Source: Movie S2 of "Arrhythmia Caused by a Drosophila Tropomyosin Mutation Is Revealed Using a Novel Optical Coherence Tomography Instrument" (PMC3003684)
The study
The authors built an optical coherence tomography (OCT) instrument that images the beating heart inside intact Drosophila larvae, and used it to compare control larvae (w1118) with larvae carrying a null mutation in a muscle Tropomyosin gene (TM2 3), already known to affect the adult heart.

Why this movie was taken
It is an example recording from one Tropomyosin mutant larva, a wandering third instar stuck ventral side down on tape and not dissected. Single greyscale panel, no dyes or fluorescent markers: brightness is light scattered back by tissue (1300 nm source). Each frame is an en-face optical section, chosen at the depth where the heart looks widest; the larval heart is a tube bounded by two side walls. Posterior is to the right. The movie has 160 frames and is stated to run at 5 frames per second; the instrument acquires up to 5 frames per second, about the heart rate, so parts of each beat are missed. No clock, labels or scale bar in the frames.

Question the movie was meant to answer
How does the heart of this mutant larva move over time, in what direction and in what pattern?

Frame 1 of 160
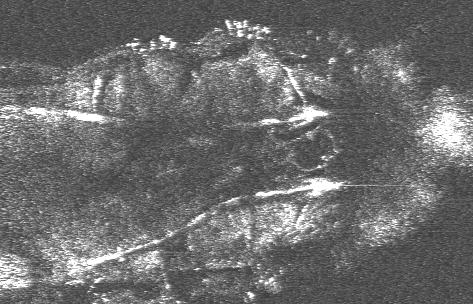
The larval heart is the rear part of the dorsal vessel, a muscular tube that draws haemolymph in through valved ostia and pushes it forward into the aorta. Its beat is myogenic, and alary muscles and other suspensory attachments hold it in the body cavity. In each cardiomyocyte, tropomyosin lies along actin and, with troponin, lets calcium switch myosin's access on and off. Loss of a muscle tropomyosin could therefore weaken contraction, slow relaxation or make the wall's pull uneven, and the movie asks which movements the intact mutant heart actually makes.

The heart is probably the dark, rounded chamber near the posterior end, its thin wall scattering light along the rear and one side while the lumen scatters little; its forward extent is hard to trace here. It lies between two very bright cords, most likely the air-filled dorsal tracheal trunks converging toward the posterior spiracles, with side branches entering the surrounding tissue, probably fat body and body wall. These trunks offer a reference for separating heart motion from whole-body motion. The chamber is open now, but one frame cannot show whether this is diastole, nor whether the mutant heart is dilated.

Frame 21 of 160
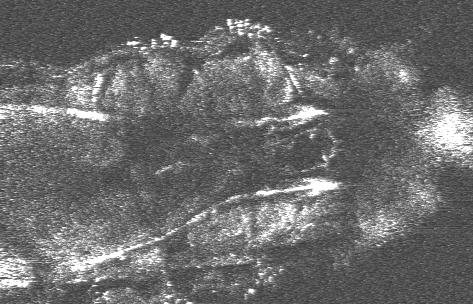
The posterior heart chamber is beating in a repeating cycle while the body stays nearly still, so most of the movement belongs to the heart. After an uneven first second, with a ring at every second sample, it settles into a 0.6-second pattern: a narrow ring spanning about two fifths of the gap between the tracheal trunks, a ring nearly 40% wider, then no closed outline. The present frame is the broad stage.

The lost outline is probably the most open stage, not an emptied heart. The weakly scattering space then fills most of the gap, and a faint strand lies beside one trunk where the broad ring's side wall lay. A stretched wall, or one lying oblique to this thin section, would scatter little. In the study's control larva the side walls likewise dim and move about 1.7 times further apart whenever the bright narrow tube is lost. Displacement above or below the section could still add to the fading.

The narrow ring is therefore probably the contracted stage. Its irregular, indented rear wall could be uneven shortening, an ostial fold or an attachment. Sampling this close to the heart rate could reverse the apparent order of stages, so narrow-to-broad need not mean filling.

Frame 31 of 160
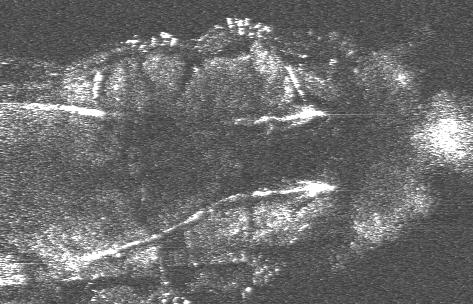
The mutant heart keeps a steady cycle for the whole 2 seconds, passing without exception from broad ring to no closed outline to narrow ring and back to broad. The pattern repeats every 0.6 seconds. That corresponds to about 1.7 beats per second if each cycle is one beat, or about 3.3 if two beats pass; sparse sampling cannot separate these, but it shows no sign of irregular timing here.

The narrow ring shows nearly the same indented rear wall each time. That weakens scan distortion as the cause and favours a real fold or a region that shortens differently, though it does not show that tropomyosin loss is responsible.

The outline is absent again now, with the dark space between the trunks at its widest, as expected of a relaxed, filled chamber. The rear end of one tracheal trunk sits slightly further back with the narrow ring than at the other two stages, so contraction is probably tugging neighbouring tissue through the heart's suspensory attachments. In Drosophila larvae the alary muscles loop around tracheal branches on their way to the heart (PMC10822924), which offers such a link.

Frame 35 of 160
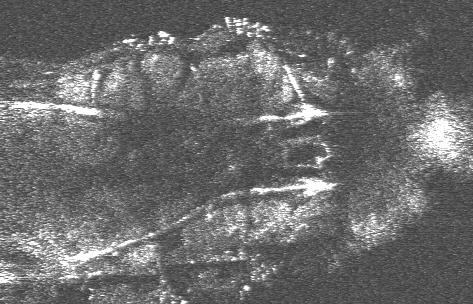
The heart repeats its cycle without a break over about 0.8 seconds: no outline, a narrow chamber, a broad chamber, no outline, then narrow again. If the blank stage is the most open one, the chamber widens from narrow to broad to fully open, then closes down within one 0.2-second step. Sampling this close to the heart rate could still reverse the true order, turning the gradual steps into contraction and the abrupt one into refilling.

The indented rear wall smooths into a rounder curve when the chamber is broad, then folds again at the same spot. That favours a flexible fold or attachment site over a fixed defect.

One tracheal trunk's rear end again sits furthest back with the narrow ring and further forward when the chamber is broad or without outline. The shift is only about a twentieth of the gap between the trunks, but it still suggests that each contraction tugs rhythmically on neighbouring tissue.

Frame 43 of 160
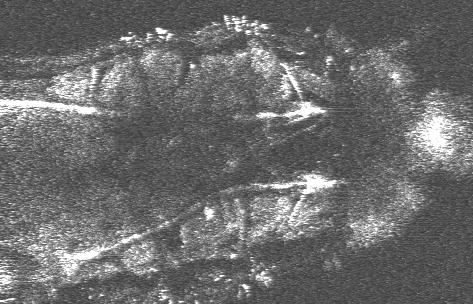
The heart keeps its three-stage cycle through these 1.6 seconds: a narrow ring returns every 0.6 seconds, each followed by a broader, thinner outline and then by none. The broad stage becomes fainter and more broken as the interval goes on, and now only the open, dark stage is left.

When the outline is lost, no two walls are seen closing together, and a broad, weakly scattering space remains between the tracheal trunks. That favours a relaxed, wide chamber over an emptied one. A thin oblique strand runs forward from near one trunk, in the position the broad ring's side wall had approached, so it is probably the side wall at its furthest outward position or suspensory tissue beside it.

Meanwhile the rear of the body has begun to shift slightly forward, and a tracheal side branch has come into view. Body-wall muscle activity is probably moving the tissue through the section as well, which may explain why the broad outline is fading.

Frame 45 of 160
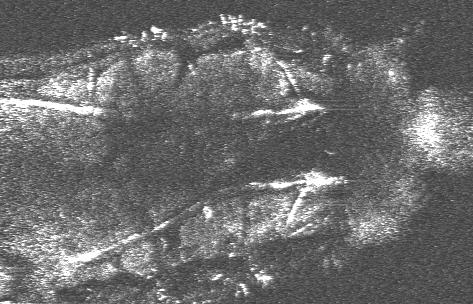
The heart's steady cycle is disturbed here for the first time since it settled. From no closed outline, a small hooked arc of rear wall appears between the tracheal ends on schedule for the narrow stage, open toward the head and with fainter wall-like strands on either side. But 0.2 seconds later, when the broad ring would be expected, only a short curved fragment remains. The heart may have changed its timing, or the moving body may have carried the broad chamber away from the section.

The arc spans only about a third of the gap between the trunks, so the section has probably caught a contracted chamber or just its rounded rear end.

The surrounding tissue has shifted slightly forward, while one trunk shows a longer rear tip and a nearby side branch is clearer. The section is therefore cutting the body at a slightly different level. Neither a missed beat nor a mutant-specific defect is shown.

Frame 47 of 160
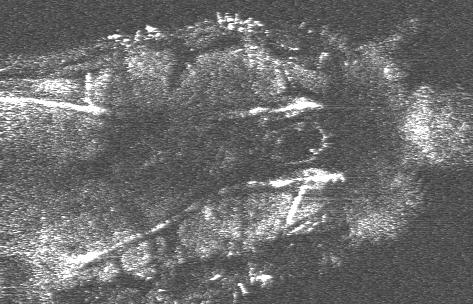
The posterior heart chamber shows its narrow and then its broad stage over about 0.4 seconds, the usual order, but the narrow ring has come only 0.4 seconds after the last one instead of 0.6. The cycle has therefore shifted by one sample, through a change in beat timing, the body's movement through the section, or both.

The narrow ring has the familiar indented rear wall. The next outline is a little over a quarter broader, its rear wall is rounder and its side walls lie closer to both tracheal trunks. The trunks do not spread apart to match, so the widening belongs to the heart and fits relaxation, with the suspensory fibres pulling the tube open. Because sampling can reverse the order of stages, the two rings could also come from a heart that is contracting from beat to beat.

The fold opens only partly, leaving a small inward spur, which again suggests a flexible fold or attachment. As the chamber broadens, the surrounding tissue shifts slightly forward and a tracheal side branch fades, so a changed section level may exaggerate the widening.

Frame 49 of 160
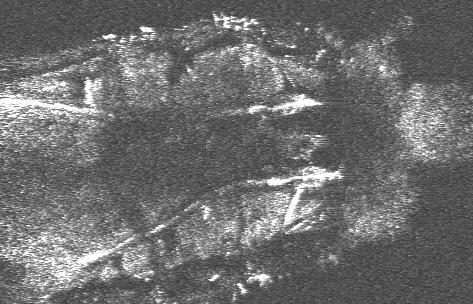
The heart's outline goes from broad to absent within 0.2 seconds, then a narrow form returns 0.2 seconds later, the same order as in its earlier steady cycle. At the loss, only a short wall fragment remains beside a wide dark space, while the tracheal trunks and their side branch stay almost unchanged. This particular disappearance therefore belongs mainly to the heart, probably because its chamber is then most open and its wall scatters least, with displacement out of the section possible too.

The returning heart is a ragged, scattering patch, roughly two thirds as wide as the earlier narrow ring, with no clear dark lumen and a deep notch on one side of its rear edge. It falls where the narrow stage is due, so the section is probably cutting a contracted, folded chamber or grazing its wall. Its stepped edges suggest that the wall was moving during the scan, so the notch cannot be taken as uneven shortening caused by tropomyosin loss.

The rear body also shifts slightly forward as the patch appears, while the tracheal tips barely follow, so tissue movement may contribute to this return.

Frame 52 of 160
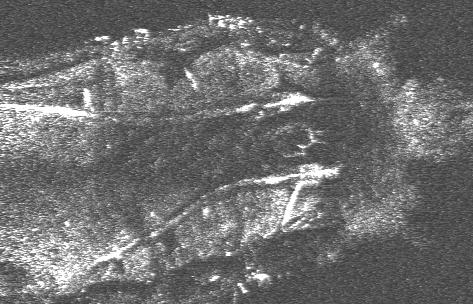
The heart completes another turn of its usual cycle, from the ragged narrow patch through an open stage to a small, folded one. The patch first gives way to a faint, wide outline with a dark lumen, whose wall then breaks into fragments as the open stage does. Now both side walls and the rear wall enclose a small lumen, spanning a little under half the gap between the tracheal trunks. The trunks have not closed in to match, so the narrowing belongs to the heart or to where the section cuts it. Contraction of the chamber wall is the simplest reading, although a section through the chamber's rounded top or bottom could look similar. The fragmentary stage lies between the wide and the small outlines, so the closing itself was not followed.

The rear wall carries forked spurs, probably puckered wall with suspensory fibres or fine tracheae attached.

Meanwhile the tissue drifts forward, and a tracheal side branch appears and persists while the heart changes. That slower drift is probably body-wall movement, separate from the beat.

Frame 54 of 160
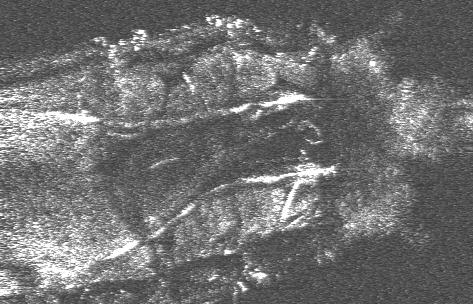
The heart's cycle is irregular again: its outline is lost within 0.2 seconds of the small, folded state, where the broad stage would normally follow, and partly returns 0.2 seconds later. The return is a small hooked rear wall, open toward the head, with a faint side strand and a separate wall fragment beside the opposite tracheal trunk. The rear ends of the trunks and the nearby side branch hardly change, so this quick loss and return belongs mainly to the heart. The chamber may have opened fully and begun to close again, or moved up or down out of the section.

Further forward, a slower change runs alongside the beat: a tracheal side branch fades steadily, its trunk shifts rearward and inward, and the weakly scattering space behind it becomes better defined. Body-wall muscle is probably tilting or shifting this region through the section.

A short, strongly scattering strand has also come into view far forward between the trunks and persists while the heart outline comes and goes. It lies well ahead of the faint strand that earlier appeared beside one trunk with the open chamber, so it is a separate structure revealed by the tilt.

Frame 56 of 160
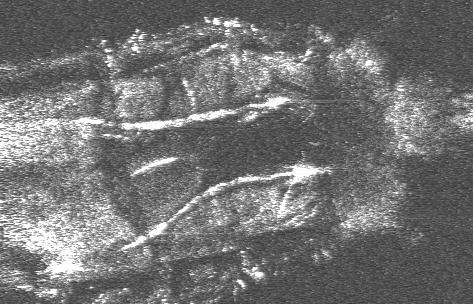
The heart shows a larger ring over 0.2 seconds, then loses its outline in the next 0.2 seconds, this time while the surrounding body also changes level. The hooked rear wall first becomes a deeper, indented arc spanning about half the gap between the tracheal trunks. Then only a small fragment remains beside one trunk, behind a dark space that runs far forward between the trunks. That again fits the fully open chamber.

With that loss, one trunk's middle stretch brightens into a continuous line as its rear tip withdraws forward, the other trunk's front end shortens, and the rear side branch fades. Body-wall muscle has probably raised, lowered or tilted the whole region, so this disappearance cannot be credited to the heartbeat alone.

The forward strand between the trunks lengthens and becomes as strongly scattering as they are, whatever the heart is doing, so it is most likely an air-filled tracheal branch. Behind it, a rounded tissue mass, perhaps fat body or gut, gains a clearer edge.

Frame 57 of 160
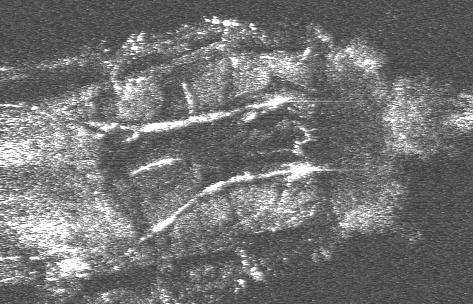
The heart returns to the section within 0.2 seconds as a small, puckered chamber, probably a contracted state or its folded rear end swinging back into view. From little more than a fragment, a jagged rear wall with short spurs now spans a little under half the gap between the tracheal trunks, with faint side walls around a small lumen. It resembles the small, folded state seen about a second ago, so this puckering recurs. The rear tips of the trunks barely move, which credits most of this return to the heart, although the fading rear side branch shows that the level there still changes somewhat.

Toward the head, the body wall is probably still shifting or tilting the tissue: one trunk's front end breaks into short forks, the other's shortens rearward, and an outer side branch sharpens. The oblique strand hardly changes as the heart returns, further supporting its identity as a tracheal branch.

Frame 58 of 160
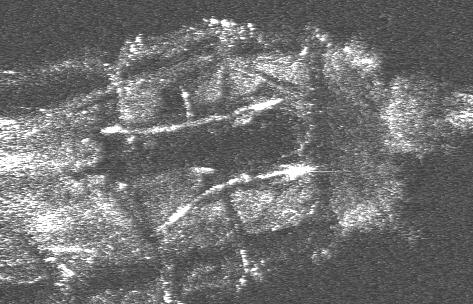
The heart changes from its puckered state to a more open, smooth-edged one within 0.2 seconds, which fits relaxation and refilling, or its swing to a wider level. The jagged rear wall becomes a thin, faint arc without obvious spurs, and the weakly scattering space in front of it broadens toward one tracheal trunk. That the puckers vanish so quickly again suggests a flexible wall that folds and unfolds. The forward-running dark space could be lumen or haemolymph around the heart, because continuous side walls are not visible.

The body moves too, so the widening cannot be credited to the heart alone. Toward the head, the forks at one trunk's front end give way to a blunt tip, the other trunk's front end shortens rearward, and the tissue ahead rearranges, probably through body-wall contraction. The oblique strand shrinks to a short piece further back, as expected if the section now cuts a sloping tracheal branch at another point, though it could be a different branch.

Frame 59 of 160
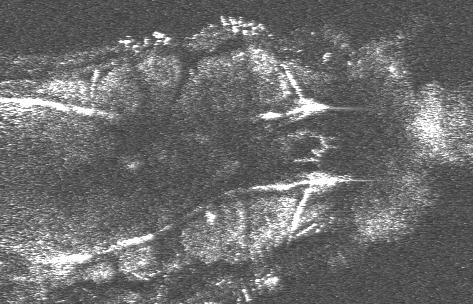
The larva's rear body has moved as a whole within 0.2 seconds, back toward where it lay about 3 seconds ago, before most of the forward drift. The arrangement of trunks, side branches and fat body now resembles that earlier one far more than the frame just before. The simplest reading is that body-wall muscle shortened this region gradually and then let go, with the tissue springing back. A pause in recording or a reset of the section depth could also produce so abrupt a jump.

Both tracheal trunks now end further back, and one can be followed much further forward. Paired side branches leave both rear trunk ends, which strengthens their identification as dorsal tracheal trunks.

The heart appears as a small, spurred ring open toward the head, spanning about two fifths of the gap between the trunks. It is the narrow stage again only 0.4 seconds after the last one, so either the beat has shifted by a sample or recorded time is missing. The section has changed level, so it cannot settle whether the forward-running dark space just before was heart lumen or surrounding body cavity.

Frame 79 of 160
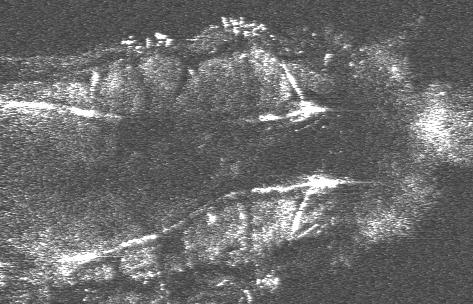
With the larva's body now holding nearly still, the heart returns to a strikingly steady cycle: a small puckered ring, a ring about a third wider and rounder, then no closed outline, repeating every 0.6 seconds for almost 4 seconds. The tracheal trunks and side branches barely move from one stage to the next, so the cycle belongs to the heart and survived the body movement.

At each loss the dark space fills most of the gap between the trunks, and only wall or suspensory fragments remain close beside one trunk and at the rear. No walls are seen closing together, so the lost outline is again better read as the relaxed, most open chamber than as emptying. A spur persists on the rear wall as the chamber rounds out, consistent with an attachment or fold.

Toward the end the narrow ring grows hazier and its rear wall opens, while the broad ring tightens slightly. The beat is therefore slowly slipping against the sampling rather than repeating it exactly.

The body settles slowly rearward, continuing its return, so the forward displacement is proving temporary.

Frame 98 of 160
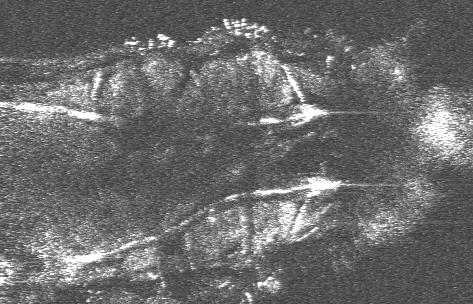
The mutant heart keeps beating steadily while the body stays almost still, with a clearly bounded ring at every third sample and wide, dark space in the two samples between. The ring is small, with a thick wall, an indented rear and a dark lumen, and spans a little over two fifths of the gap between the tracheal trunks. It is the former broad stage, which has tightened gradually as the beat slips against the sampling.

The former narrow stage shows what becomes of the wall when the outline is lost. Seen every 0.6 seconds, its rear wall thins, breaks into fragments and moves rearward by about a sixth of the gap between the trunks, while its side fragments spread toward both trunks. The chamber is therefore opening, with its wall losing contrast as it spreads, rather than only swinging out of the section.

Now this stage shows an oblique strand near one trunk, a dark space beside it and small fragments at the rear, which fits a chamber near its most open. One trunk's rear tip sits further back with the ring than with the widest dark stage, again suggesting a tug with contraction.

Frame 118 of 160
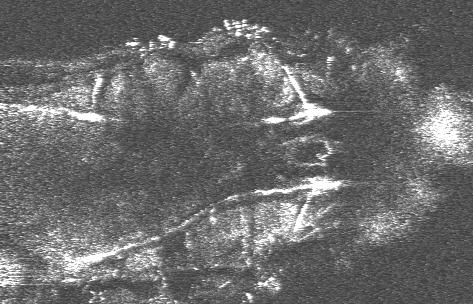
The heart beats on, but its timing falters briefly while the body is still. The small ring returns every 0.6 seconds at first, with two open, dark samples between. Then a second small, hazy ring comes only 0.4 seconds after the last, followed by an open chamber with a hooked rear wall and a broader ring. From about 1.6 seconds before the present frame the regular order is back: narrow ring, broad ring, no closed outline, every 0.6 seconds.

Because the tracheal trunks hold their place, body movement does not explain this shift. A ring arriving early in the samples could mean an early beat, or a delayed one if two beats normally pass in each 0.6 seconds, so its direction cannot be told.

The narrow ring spans about two fifths of the gap between the trunks and the broad ring is over 40% wider. While no ring is seen, an oblique strand lies beside one trunk, where the broad ring's side wall had moved, so it is probably the side wall or its suspension with the chamber fully open. That trunk's rear end sits slightly further back with the narrow ring, again hinting at tugging.

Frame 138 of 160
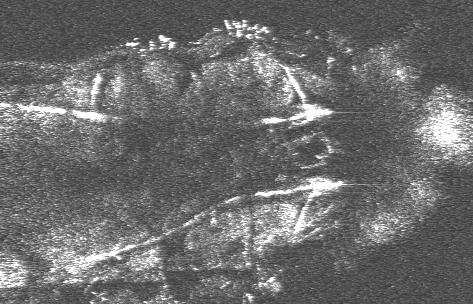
The mutant heart loses its regular rhythm for about 3 seconds without any matching body movement. After one more narrow and broad ring, the chamber shows no contracted stage for about 1.2 seconds. It appears instead as a faint, very wide outline reaching close to both tracheal trunks and further back than the broad ring, alternating with samples where the wall nearly vanishes. This links the broad ring to the lost outline and supports the blank stage as an open, relaxed chamber. The alternation shows that the wall was still moving, so this is not a complete stop, though longer relaxation is possible.

Contracted-looking forms then come at uneven spacing: two ragged patches 0.4 seconds apart, a rounded broad ring, another patch and finally a ring. The patches are nearly as wide as the narrow ring but have little or no dark lumen. The chamber may be folded almost shut there, or the section may graze its roof or floor.

One trunk's rear end sits slightly forward when the chamber is open. Sparse sampling cannot tell slowed beats from early ones.

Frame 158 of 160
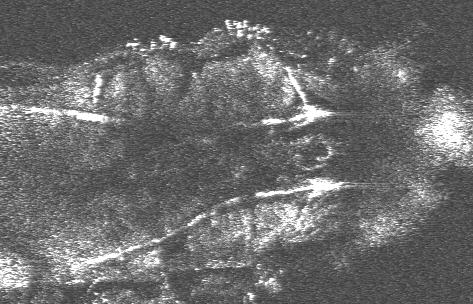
The mutant heart has returned to a steady pattern, broken once. A narrow ring with an indented rear wall appears every 0.6 seconds, with open, dark samples between. Just over halfway through, a hazy patch without a clear lumen comes 0.4 seconds after the last ring, followed by a faint wide outline and a blank. The ring then resumes its 0.6-second spacing up to the present frame. The body barely moves, so the slip belongs to the heart's timing relative to the sampling.

In the blank samples the oblique strand beside one tracheal trunk reappears around a wide dark space, and that trunk's rear tip often sits slightly forward; with the ring both reverse. This repeated coupling fits a chamber that opens outward until its side wall lies near the trunk, then contracts and tugs its neighbours slightly rearward.

The returning chamber has a hazier lumen, and its rear wall is finally rounder without being wider. Unfolding therefore need not mean filling. A tracheal side branch also blurs, so a small change in section level could explain the new shape.

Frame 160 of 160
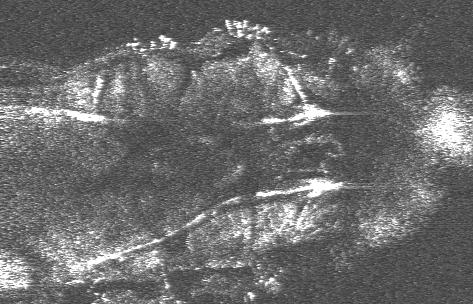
The mutant heart passes once more through its open stage and begins to show a bounded chamber again within 0.4 seconds. While the outline is missing, only specks remain near its rear end, the oblique strand reappears beside one tracheal trunk, and that trunk's rear tip again sits slightly forward. Both changes reverse on return, so they keep tracking the heart.

The returning chamber is roughly a tenth wider than the ring before and reaches slightly further back, although the trunks keep their spacing. That fits a chamber caught between its open and contracted stages, or a slightly different level. Its rear wall is fainter and indented again, so the rounder shape just before was temporary.

Over the whole recording, this heart opens and closes between the trunks in a cycle that repeats every 0.6 seconds in the samples, interrupted by several shifts in timing. The rear wall moves back as the chamber opens and forward as it closes. Whether it also rises or sinks, and its true rate, cannot be read from this movie.

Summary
The larval heart is a self-paced muscular tube that relaxes to draw in haemolymph through its ostia, then contracts to push it toward the head. Elastic suspensory attachments pull it open. Here its posterior chamber lay between two cords, most likely the dorsal tracheal trunks, and kept beating for about 32 seconds. For long stretches it cycled every 0.6 seconds in the samples through a narrow ring, a ring about 40% wider, and no closed outline (frames 5 to 44, 59 to 79, 112 to 122). From about frame 80 to 105, and again near the end, one ring alternated with two open samples. The stage without outline is probably the most open: walls fade as they spread toward the trunks and rearward. From about 8.4 to 11.4 seconds, the rear body drifted forward and tilted, probably through body-wall contraction, then sprang back at 11.6 seconds to roughly its position 3 seconds earlier. It settled slowly, and the last frame closely matches the first.

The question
The movie answers partly. The mutant heart moves mainly by opening and closing across its width, with its rear wall moving back as it opens and forward as it closes (frames 74 to 95, 121 to 126). The control larva in the same study behaves alike: its walls spread about 1.7-fold while its bright narrow tube is lost. In another mutant recording, a pausing heart rests wide open between the trunks. Vertical swing may contribute but is not needed. The pattern is regular with interruptions: the cycle slips by a sample at frames 44 to 46, 105 to 107 and 147 to 149, and is disordered from 123 to 138. The 0.6-second cycle means about 1.7 beats per second, or about 3.3 with two beats per cycle. The faster value is nearer the 277 beats per minute reported for second-instar larvae, with no significant change in the third (PMC4565115), and would reverse the apparent order of stages. The true rate, the order of stages and any mutant effect remain unresolved.

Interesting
First, the timing slips abruptly in this mutant, including when the body is still (frames 105 to 112, 123 to 138, 147 to 152). The control slips too, but smoothly, about once every 7 seconds, as a steady rate slightly off the sampling would. I am fairly sure of the difference between these two recordings, unsure that tropomyosin loss causes it. Imaging many larvae of each genotype, and rescued mutants, at over 30 frames per second would test it.

Second, the rear wall folds and smooths repeatedly at a similar place (frames 31 to 35, 47, 118, 160). This could be a suspensory attachment, an ostial fold or locally weak shortening. I am fairly sure it recurs, unsure what it is. Labelled heart muscle and extracellular matrix, compared with controls and rescued mutants, would identify it.

Third, one tracheal trunk's rear tip sits slightly further back with the contracted ring and forward when the chamber opens, by about a twentieth of the gap between trunks. The beat may tug the trachea, since alary muscles loop around tracheal branches on their way to the heart (PMC10822924). I am fairly sure of the coupling, less of its cause. Fast volumetric OCT with tracked tips, before and after cutting alary muscles, would test it.

